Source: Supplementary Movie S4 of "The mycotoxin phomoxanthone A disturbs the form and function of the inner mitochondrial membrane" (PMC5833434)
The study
The authors treat cultured human and mouse cells with phomoxanthone A (PXA), a toxic compound made by the fungus Phomopsis longicolla, and test what it does to mitochondria and cell survival.

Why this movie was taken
It follows two proteins linked to apoptosis in a living cell exposed to PXA. An HCT116 cell (human colon cancer line) transiently expresses GFP-BAX (green), a tagged pro-apoptotic protein that can act at the outer mitochondrial membrane, and SMAC-mCherry (magenta), a tagged protein normally held inside mitochondria. PXA (10 µM) was added at about t = 0. Single panel, confocal live imaging with both channels overlaid, one image every 5 min; the printed clock runs from 0 to 160 min. The last frame, at 160 min, shows only the clock and scale bar. Parts of other cells are visible at the edges. Scale bar 10 µm.

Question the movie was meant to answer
Does the distribution of the green and magenta signals within the cell change after PXA is added, and if so, how and when?

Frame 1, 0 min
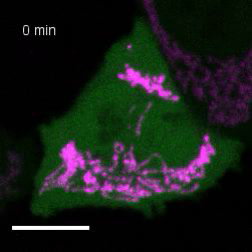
This HCT116 cell carries both halves of a death switch that is still off. BAX is known from other work to shuttle between the cytosol and the outer mitochondrial membrane in healthy cells; when activated, it inserts there, oligomerises and opens pores. SMAC sits behind that membrane, in the intermembrane space, and once released it blocks the IAP proteins that restrain caspases. The two reporters therefore test successive steps: BAX gathering on mitochondria, then SMAC spilling into the cytosol. PXA, just added, probes whether damage to mitochondria triggers them.

At 0 min GFP-BAX is spread evenly through the cell, including the central nuclear area, where slightly dimmer patches are probably nucleoli, and it forms no puncta on the mitochondria. SMAC-mCherry is confined to mitochondria, with no evident haze between them, so the outer membrane is holding it in. The mitochondria are mostly packed around the nucleus, with thin tubules and a small loop among dense clumps; the clumps may be crowded or overlapping mitochondria, or an effect of overexpression, so they don't by themselves indicate damage. The cell is still spread, with pointed corners and no blebs. Its larger neighbour has dimmer SMAC-mCherry and only about a fifth of this cell's GFP-BAX signal, part of which may be autofluorescence, as expected from uneven transient transfection.

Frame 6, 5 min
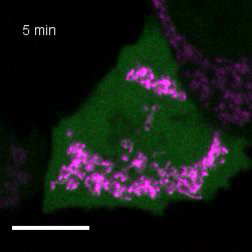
The mitochondria respond to PXA within 5 min: the tubular network breaks into short, rounded units, while the BAX-SMAC switch stays off. The thin tubule crossing the nuclear region is now a short, thicker piece beside two small round bodies, and the arching tubules below the nucleus have given way to granules and tiny rings. A slight focus change could hide some tubules, but it wouldn't readily produce this shift throughout the cell. In the paper's companion movies, mouse fibroblasts fragment within about a minute of PXA and keep their tubules for 5 min in solvent alone, so PXA is the likely cause here.

SMAC-mCherry still marks only mitochondria, without a clear cytosolic haze, and GFP-BAX remains even and free of puncta. Fragmentation therefore precedes any visible BAX gathering or SMAC release, so BAX clustering is unlikely to be driving it. Rings with dim centres fit SMAC lying around a swollen matrix, though the resolution can't exclude curled tubules. PXA probably disturbs the inner membrane; in other cells, loss of its potential activates the protease OMA1, which cleaves OPA1 and blocks fusion. That can't be the whole explanation, since a companion fibroblast lacking OMA1 and YME1L1 also fragments within about 3 min of PXA.

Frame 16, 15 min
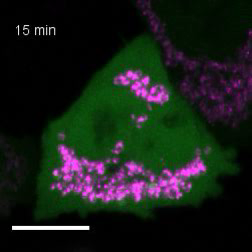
PXA's effect on mitochondrial shape now runs nearly to completion, while SMAC stays locked inside. Fragmentation was less complete at 5 min than I implied: a few thin strands still joined swollen bodies at 10 min, but by 15 min almost all mitochondria are separate, compact granules. The neighbour's mitochondria also look more granular despite its much weaker GFP-BAX, so the overexpressed reporter is unlikely to cause this. Fission with fusion blocked is one explanation, but tubules could also bead and pinch through swelling or constriction: in a companion movie, fibroblasts lacking the fission protein DRP1 still turn into rows of beads within about 7 min of PXA.

SMAC-mCherry leaves no obvious haze between granules, so the outer membrane still retains it. GFP-BAX brightens across cytosol and nucleus alike, too broadly for mitochondrial recruitment; a focus shift or thickening cell is likelier than new protein within minutes. One faint GFP-BAX patch among the lower mitochondria, present since 10 min, is too isolated to call activation. The cell's upper tip has pulled back by about 2 µm, perhaps early loss of spreading, but there are no clear blebs.

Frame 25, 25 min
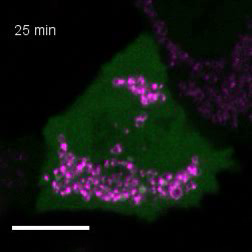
PXA's damage to the mitochondria moves from fragmentation toward swelling and remodelling, while the BAX-SMAC switch stays essentially off. The densely packed granules of 15 min loosen into more distinct round bodies by 25 min. Several show SMAC-mCherry as a rim around a dim centre, including one about 1.5 µm wide in the right-hand part of the lower cluster. SMAC excluded by an expanded matrix would give this pattern, probably after the inner membrane was disturbed, but a curled mitochondrion or a ring of small ones could look similar.

SMAC-mCherry still leaves the cytosol and nucleus clear, so most outer membranes remain sealed. The GFP-BAX patch among the lower mitochondria persists, with one or two fainter patches now nearby; these could be early BAX clusters or unrelated aggregates. GFP-BAX dims throughout the cell, and the neighbour's SMAC-mCherry dims too, so a focus shift is likelier than protein loss. The upper tip has retracted no further, weakening my suggestion of early loss of spreading.

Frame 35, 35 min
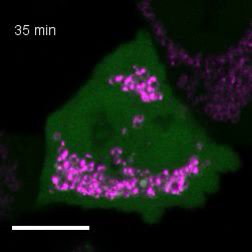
PXA-treated mitochondria stay fragmented and now mainly rearrange, with no sign that the death switch has tripped. The looser bodies below the nucleus draw together into a denser band by 35 min, perhaps because fragmented mitochondria are being moved or are settling inward, although a focal shift could add to the crowding. The small body just above this band opens into a clear ring at 30 min, then an irregular, partly open ring at 35 min. That change fits a swollen or curled mitochondrion, or several touching ones, so dim centres still don't prove matrix swelling.

SMAC-mCherry leaves the nucleus and cytosol clear, so outer membranes mostly hold. The main GFP-BAX patch persists without growing or multiplying, which favours a stable aggregate over spreading activation. A few pale bodies at the cluster's edges carry weak SMAC and perhaps some BAX, too few to call release. The cell stays spread; its upper tip extends slightly and its side lobes remodel, so there is no apoptotic shrinkage.

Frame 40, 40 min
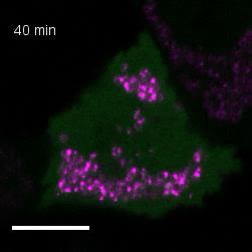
PXA-treated mitochondria remain fragmented, and the BAX-SMAC switch still shows no sign of tripping at 40 min. GFP-BAX dims by about 40% across cytosol and nucleus, which could suggest BAX leaving the cytosol for mitochondria, but no mitochondria gain BAX puncta. SMAC-mCherry dims too, including in the BAX-poor neighbour, so a focus shift is the likelier cause. SMAC release should instead raise a haze through the cytosol and nucleus, and both stay clear while the granules keep sharp SMAC signal, so most outer membranes probably still hold.

The band below the nucleus looks looser, and the body over the nuclear region now resolves into two or three beads; fission or a different view of touching mitochondria could explain either. The main GFP-BAX patch is no longer visible. It may have left the focal plane or dispersed, so my case for a stable aggregate is weaker. The cell stays spread, without blebs.

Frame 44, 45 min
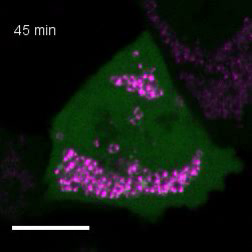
PXA-treated mitochondria stay fragmented and the BAX-SMAC switch stays off at 45 min; this frame mostly settles what happened at 40 min. GFP-BAX brightens again through cytosol and nucleus, SMAC-mCherry recovers with it, and dim nuclear patches, probably nucleoli, reappear. Such a joint rebound within 5 min fits a return of focus and argues against BAX having left the cytosol for mitochondria.

A faint GFP-BAX patch is again visible among the lower mitochondria, with one or two weaker spots nearby. If it is the earlier patch, it had left the focal plane rather than dispersed, which again favours a stable aggregate, though a small early BAX cluster remains possible.

The mitochondria below the nucleus form a dense band of separate round units, several with dim centres, and the small body above it is again a clear ring. Matrix swelling still fits. SMAC-mCherry leaves no haze between them, so most outer membranes probably hold, and the cell remains spread.

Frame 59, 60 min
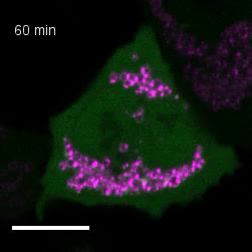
PXA-treated mitochondria keep reshaping and moving, while the BAX-SMAC switch remains essentially off an hour after treatment. SMAC-mCherry still leaves cytosol and nucleus clear, so most outer membranes probably hold. The mitochondria in the upper cluster open into more distinct round units with dim centres, consistent with matrix swelling. The ring above the lower band persists as it shifts, which makes a chance grouping of separate mitochondria less likely, though a curled one remains possible. A short beaded strand beside it at 55 min is gone by 60 min, so mitochondria may still briefly line up or join.

GFP-BAX dims gradually through cytosol and nucleus after 50 min; bleaching or focus could explain this. A few pale spots, in the lower band and at the end of the upper cluster, may carry BAX with SMAC, but they're too few and faint to call recruitment. The cell extends its upper tip and a thin process at a lower corner, so it's still actively remodelling its edge, without blebs.

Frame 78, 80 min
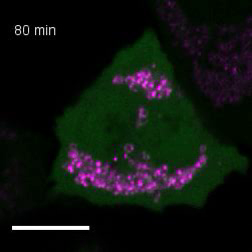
PXA-treated mitochondria stay fragmented and mobile through 80 min, and the BAX-SMAC switch still doesn't visibly trip. SMAC-mCherry remains in discrete bodies, with cytosol and nucleus clear, so most outer membranes probably hold. GFP-BAX stays even; the pale patch in the lower band, perhaps a BAX aggregate, persists to 75 min but isn't evident at 80 min, so it hasn't spread into mitochondrial recruitment. GFP-BAX brightens at 75 min and dims again by 80 min, making focus a better explanation than bleaching for much of the dimming I noted at 60 min.

The body over the nuclear region lengthens by 70 min and stays elongated, through stretching or alignment of touching units. The small ring elongates too, then is round again at 80 min beside a separate granule, which favours a flexible or turning swollen mitochondrion with a neighbour close by.

The cell withdraws its thin lower process, extends its right-hand corner by about 1 µm, and forms one brief rounded bulge at its lower edge at 70 min. That is edge remodelling, not sustained apoptotic blebbing.

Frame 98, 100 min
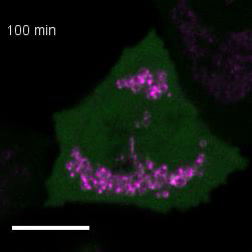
PXA-treated mitochondria now look more swollen, yet SMAC stays largely inside them and the BAX-SMAC switch still hasn't visibly tripped. By 100 min more bodies in both clusters show a SMAC-mCherry rim around a dim centre, some about 1-1.5 µm wide, which strengthens the case for matrix expansion; touching mitochondria could still mimic the largest. Cytosol and nucleus stay almost clear, so most outer membranes probably hold.

The small ring becomes irregular, then compact with a notch at 90 min, and elongates at 95 min; at 100 min a thin strand about 3 µm long stands near its place. The ring may have stretched or turned edge-on, or another mitochondrion may have moved in.

Beside it, a region about 2-3 µm wide that excludes GFP-BAX, recognisable since about 15 min, deepens at 90 min from about half to 0.4 of the nuclear level. It is perhaps a vacuole or other organelle displacing cytosol, swelling or coming better into focus. A pale BAX-SMAC spot recurs in the lower band without spreading. The cell sharpens its lower left corner and remains spread, without blebs.

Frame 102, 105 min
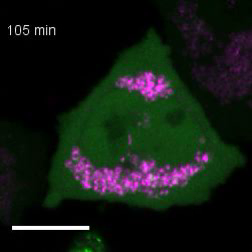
The BAX-SMAC switch in this cell still largely holds at 105 min. GFP-BAX brightens together across cytosol and nucleus, the probable nucleoli reappear, and both neighbours brighten too, so a focus change is likelier than new protein. SMAC-mCherry stays mostly in discrete granules. A faint, even SMAC signal between them, in nucleus and cytosol alike, is about 1.5 times as strong as at 75 min, when GFP-BAX was nearly as bright, while the neighbours' open cytoplasm shows no such rise. Slight early leakage, SMAC not yet imported or blur from granules out of focus could explain it. Pale BAX-SMAC spots in the lower band remain few.

The mitochondria now look smaller and more tightly packed, with fewer clear rims. My 100 min case for increasing swelling therefore depended partly on focal plane, though real shrinkage or clustering is possible. The thin strand beside the nucleus is shorter, and the BAX-poor region beside it is smaller, for which focus could also account.

A rounded body below the cell, glimpsed faintly at 30-35 min and with a hint of puncta at 75 min, now shows bright GFP-BAX puncta. It may be another cell, or a fragment of one, whose BAX clustered before this cell's did, brought into view by the focus change. The main cell rounds its lower left corner into a small knob yet stays spread.

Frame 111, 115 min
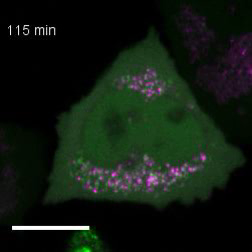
The BAX-SMAC switch trips between 110 and 115 min: SMAC-mCherry spills into the cytosol and GFP-BAX begins to gather on the mitochondria. At 110 min SMAC is still retained and BAX on the clusters is no higher than at 105 min. By 115 min the area of strong mitochondrial SMAC has halved and a haze fills the cytosol to the cell's corners, while BAX on the clusters is only about 10% higher, seen as fine specks. The images can't order the two events; in another human cell line SMAC escaped about a minute before BAX recruitment became measurable (PMC5589231). The neighbour keeps its SMAC granules, so focus or bleaching can't explain this.

Release is uneven: the left ends of both clusters are most depleted, while other granules stay SMAC-rich, although BAX has risen about equally along the lower band. BAX pores opening at slightly different times, or growing at different rates, would fit. The nucleus has gained only about two-thirds as much SMAC haze as the cytosol, probably because the tagged protein takes minutes to cross nuclear pores.

The lower right edge turns scalloped, perhaps early retraction or blebbing, but the cell remains spread. Fragmentation thus preceded release by about 100 min.

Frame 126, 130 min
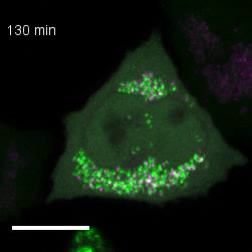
BAX activation now spreads to nearly all the mitochondria. GFP-BAX puncta multiply at 120 min and keep brightening, so that by 130 min BAX on the clusters averages about twice the diffuse level. The diffuse pool in nucleus and cytosol falls by less than 10%, so most BAX in view is still mobile, or light from the new puncta and slight thickening of the cell hide some of its loss. Most of this build-up follows the first SMAC release, so the earliest pores probably need only a little BAX and clusters keep growing afterwards, as reported in other apoptotic cells (PMC8901441).

SMAC-mCherry keeps draining from the granules, most completely at the left ends of both clusters. The mitochondria over the nuclear region now show BAX spots with almost no SMAC. Some bodies still hold both proteins, through incomplete release or late opening. By 120 min the nucleus carries a SMAC haze equal to the cytosol's relative to BAX, so entry into it took only minutes, and the contrast I noted at 115 min was brief.

The cell's left side draws in by about 1 µm and the scalloped lower edge smooths, so early blebbing isn't supported. The BAX-poor neighbour keeps its SMAC granules; BAX overexpression may have sensitised this cell.

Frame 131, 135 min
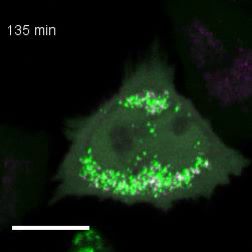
The cell now begins to lose its spread shape, about 20 min after SMAC release first appeared. Its upper and left margins pull inward, leaving thin spikes that look like retraction fibres still anchored where the edge had been, and the upper mitochondrial cluster moves about 2 µm toward the nucleus. The lower left tapers and the lower edge turns jagged, while the right corner stays extended, so contraction is uneven. The small inward movement of the left side at 130 min was probably its start. In other apoptotic cells, caspases cut ROCK1 and adhesion proteins, driving actomyosin contraction and detachment; that would fit here, but caspase activity isn't reported. There are no clear rounded blebs or nuclear condensation.

BAX puncta brighten and crowd together, and fewer granules show SMAC without BAX, so recruitment and release probably continue. Diffuse BAX no longer dims and may rise slightly; thickening of the contracting cell could mask further loss from the mobile pool. The neighbour keeps its SMAC clusters and shows no comparable collapse.

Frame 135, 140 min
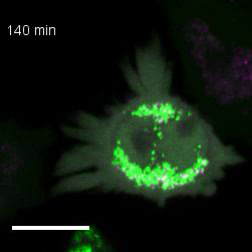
The cell body now contracts strongly while its outermost attachments hold. Between 135 and 140 min the left end of the lower mitochondrial band moves about 4 µm inward and the cell's centre rounds up around the nucleus. The old margin splits into finger-like lobes of cytoplasm whose tips stay near its former left and upper limits. Actomyosin tension pulling against surviving adhesions would produce this, so contraction probably outpaces the detachment I suggested at 135 min. Caspase-cleaved ROCK1 remains a plausible driver, unmeasured here.

The probable nucleoli move closer together, so the nucleus is likely being squeezed or tilted; this isn't evidence of chromatin condensation. One small rounded knob at the lower right could be a first bleb.

BAX puncta merge into a nearly continuous band, with only scattered SMAC-rich spots remaining. Mitochondrial crowding and cell thickening probably contribute, alongside further recruitment. The BAX-poor neighbour stays spread and keeps its SMAC clusters.

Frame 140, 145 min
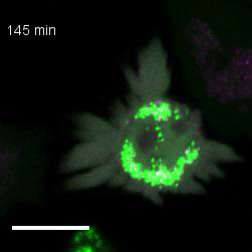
The cell's contraction now reaches its right side, so the body is rounding up from all around while pulling against its remaining attachments. Between 140 and 145 min the smooth right and lower right margin sinks inward and leaves pointed lobes of cytoplasm like those already on the left, with the farthest right tip almost where it was. The left tips give way by about 1 µm, so some adhesions are probably slipping or releasing under tension. The rounded knob at the lower right is gone and pointed lobes occupy that edge, so my suggestion of a first bleb isn't supported.

The lower BAX-coated mitochondrial band narrows by about 2 µm and curves more tightly around the nuclear region. The probable nucleoli draw closer again, consistent with nuclear squeezing or tilting; condensation still isn't evident. BAX clusters look more continuous, largely through crowding, with a few SMAC-rich spots persisting. The BAX-poor neighbour still keeps SMAC in clusters and doesn't contract, so this collapse continues to track with BAX activation and SMAC release.

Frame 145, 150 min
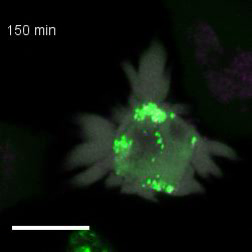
The contracted cell body is probably rounding up in depth now, lifting BAX-coated mitochondria out of the focal plane rather than losing BAX from them. Most of the lower band vanishes between 145 and 150 min, leaving separate clusters at the upper, left and lower edges, while a soft GFP-BAX haze brightens where the band had been. Blurred light from mitochondria above or below would give that haze. BAX detachment could too, but membrane-inserted oligomers are stable in other cells and the remaining puncta stay bright. The neighbour's SMAC keeps the same patches and about the same sharpness, so a shift of the whole focal plane is a less likely cause than movement within this cell, though a small one can't be excluded.

The left cluster sits about 1 µm farther out, so the body no longer narrows in this plane. Its cytoplasmic lobes persist, but several tips draw in by roughly 0.5-1 µm, consistent with adhesions slowly yielding. In the lobes diffuse BAX keeps falling relative to SMAC, so recruitment of BAX from the cytosol probably continues. There are still no clear rounded blebs or condensed nucleus.

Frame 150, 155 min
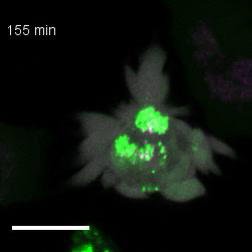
The dying cell now probably begins to bleb. Along its lower edge, the pointed lobes of 150 min give way to smooth, rounded bulges, the largest about 5 µm wide at the lower right, with another swelling on the right flank. They hold diffuse GFP-BAX but few or no mitochondria, as expected if contraction raises pressure and pushes cytosol out where membrane detaches from the cortex. The two on the right carry more BAX relative to SMAC than the older anchored lobes, as if filled from the cell body rather than from the lobes, although blur from BAX-coated mitochondria could add to this. One frame can't show whether the bulges retract. Elsewhere, left and upper tips draw in by roughly 0.5-1 µm while the farthest right tip holds, so adhesions yield unevenly.

BAX-coated mitochondria gather into compact upper and left masses, and more appear over the nuclear region as the haze below fades. This supports out-of-plane mitochondria over BAX detachment at 150 min. A few SMAC-rich spots persist among them, so release or clearance remains incomplete. Nuclear condensation still isn't evident, and the BAX-poor neighbour's SMAC, though dim, stays in patches.

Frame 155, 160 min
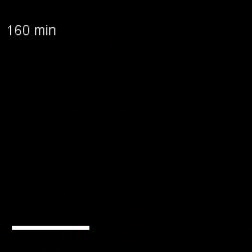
The cell's fate after 155 min is unknown, because the 160 min frame carries no image data. Both reporters vanish at once from this cell and all its neighbours, so the blank can't be read as lysis, detachment or loss of BAX and SMAC. Whether the rounded bulges at the lower edge retract, as true blebs often do, therefore stays open.

The last interpretable state is a contracted cell with BAX-coated mitochondria and residual SMAC-rich spots. In this cell, mitochondria fragmented within about 15 min of PXA, BAX clustered and SMAC spilled out around 110-115 min, and contraction followed from about 135 min. That order fits early mitochondrial damage leading to BAX pores, SMAC release and probably caspase-driven collapse. One BAX-overexpressing cell can't prove that chain, though: caspases weren't imaged, and the BAX-poor neighbour fragmented without visibly releasing SMAC by 155 min.

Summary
BAX in the cytosol and SMAC inside mitochondria report two steps of one death switch: active BAX opens the outer membrane, and SMAC escapes to relieve the block on caspases. PXA disturbed mitochondrial shape first. The tubules seen at 0 min began breaking up by 5 min and were almost all separate granules by 15 min; dim-centred bodies later suggested matrix swelling, although focus and crowding leave this uncertain. For about 95 min more, GFP-BAX stayed essentially diffuse and SMAC-mCherry stayed in mitochondria, apart from a faint rise in diffuse SMAC by 105 min that may or may not be leakage.

The switch then tripped quickly. Between 110 and 115 min the area of strong mitochondrial SMAC halved, SMAC filled the cytosol and the first fine BAX specks dotted the mitochondria; SMAC evened out into the nucleus by 120 min. BAX kept accumulating, to about twice the diffuse level by 130 min. From 135 min the cell contracted, leaving anchored cytoplasmic lobes by 140 min, and possible blebs appeared at 155 min. Caspase-driven contraction is plausible but unmeasured. The 160 min frame carries no image data.

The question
Yes, both distributions change, and for this cell the movie answers clearly how and when. GFP-BAX is diffuse at 0, 40 and 100 min, apart from a few pale patches, then starts gathering on mitochondria between 110 and 115 min and coats them by 140 min. SMAC-mCherry changes shape early, from tubules to granules, but leaves mitochondria in bulk only between 110 and 115 min; by 140 min it is spread through the cell with a few rich spots remaining. The 5 min interval can't order the first BAX clustering and SMAC release. The answer is only partial for cause and generality. Companion movies of mouse fibroblasts show that PXA fragments mitochondria within minutes while solvent alone leaves them tubular for 5 min, but BAX and SMAC have no untreated control. One BAX-overexpressing cell responded while its BAX-poor neighbour visibly kept its SMAC; a rounded body at the lower edge already carried BAX puncta at 105 min.

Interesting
First, fragmentation preceded release by about 100 min, and the neighbour's mitochondria became granular without visible release. Fragmentation may therefore be insufficient to activate BAX, with BAX dose setting the delay. I'm confident of the delay, but not of the dose effect. Imaging many cells across a range of BAX levels, including BAX/BAK-deficient cells, with vehicle controls would test it.

Second, release was uneven: the left ends of both clusters lost most SMAC, and some SMAC-rich spots lasted to 155 min. In other cells BAX recruitment starts almost together throughout a cell but proceeds at different rates at each site (PMC5589231). That could explain the pattern, as could mitochondria that resist pore opening. The unevenness is clear; a spreading wave is a guess. Imaging in 3D every few seconds, with a membrane-potential dye, would help.

Third, most BAX accumulated after SMAC had begun escaping: at 115 min half the strong SMAC area was gone while BAX on the mitochondria had risen only about 10%. Other work also finds that SMAC leaves at or just before measurable BAX recruitment (PMC5589231) and that BAX assemblies keep growing afterwards (PMC8901441). Small early BAX assemblies may suffice, with later clusters enlarging the pores or serving another role. I'm fairly sure of the order, because most of the rise came before the strong contraction; crowding affects mainly the signal after 135 min. Faster imaging of endogenously tagged BAX, with and without caspase inhibition, would separate recruitment from contraction.

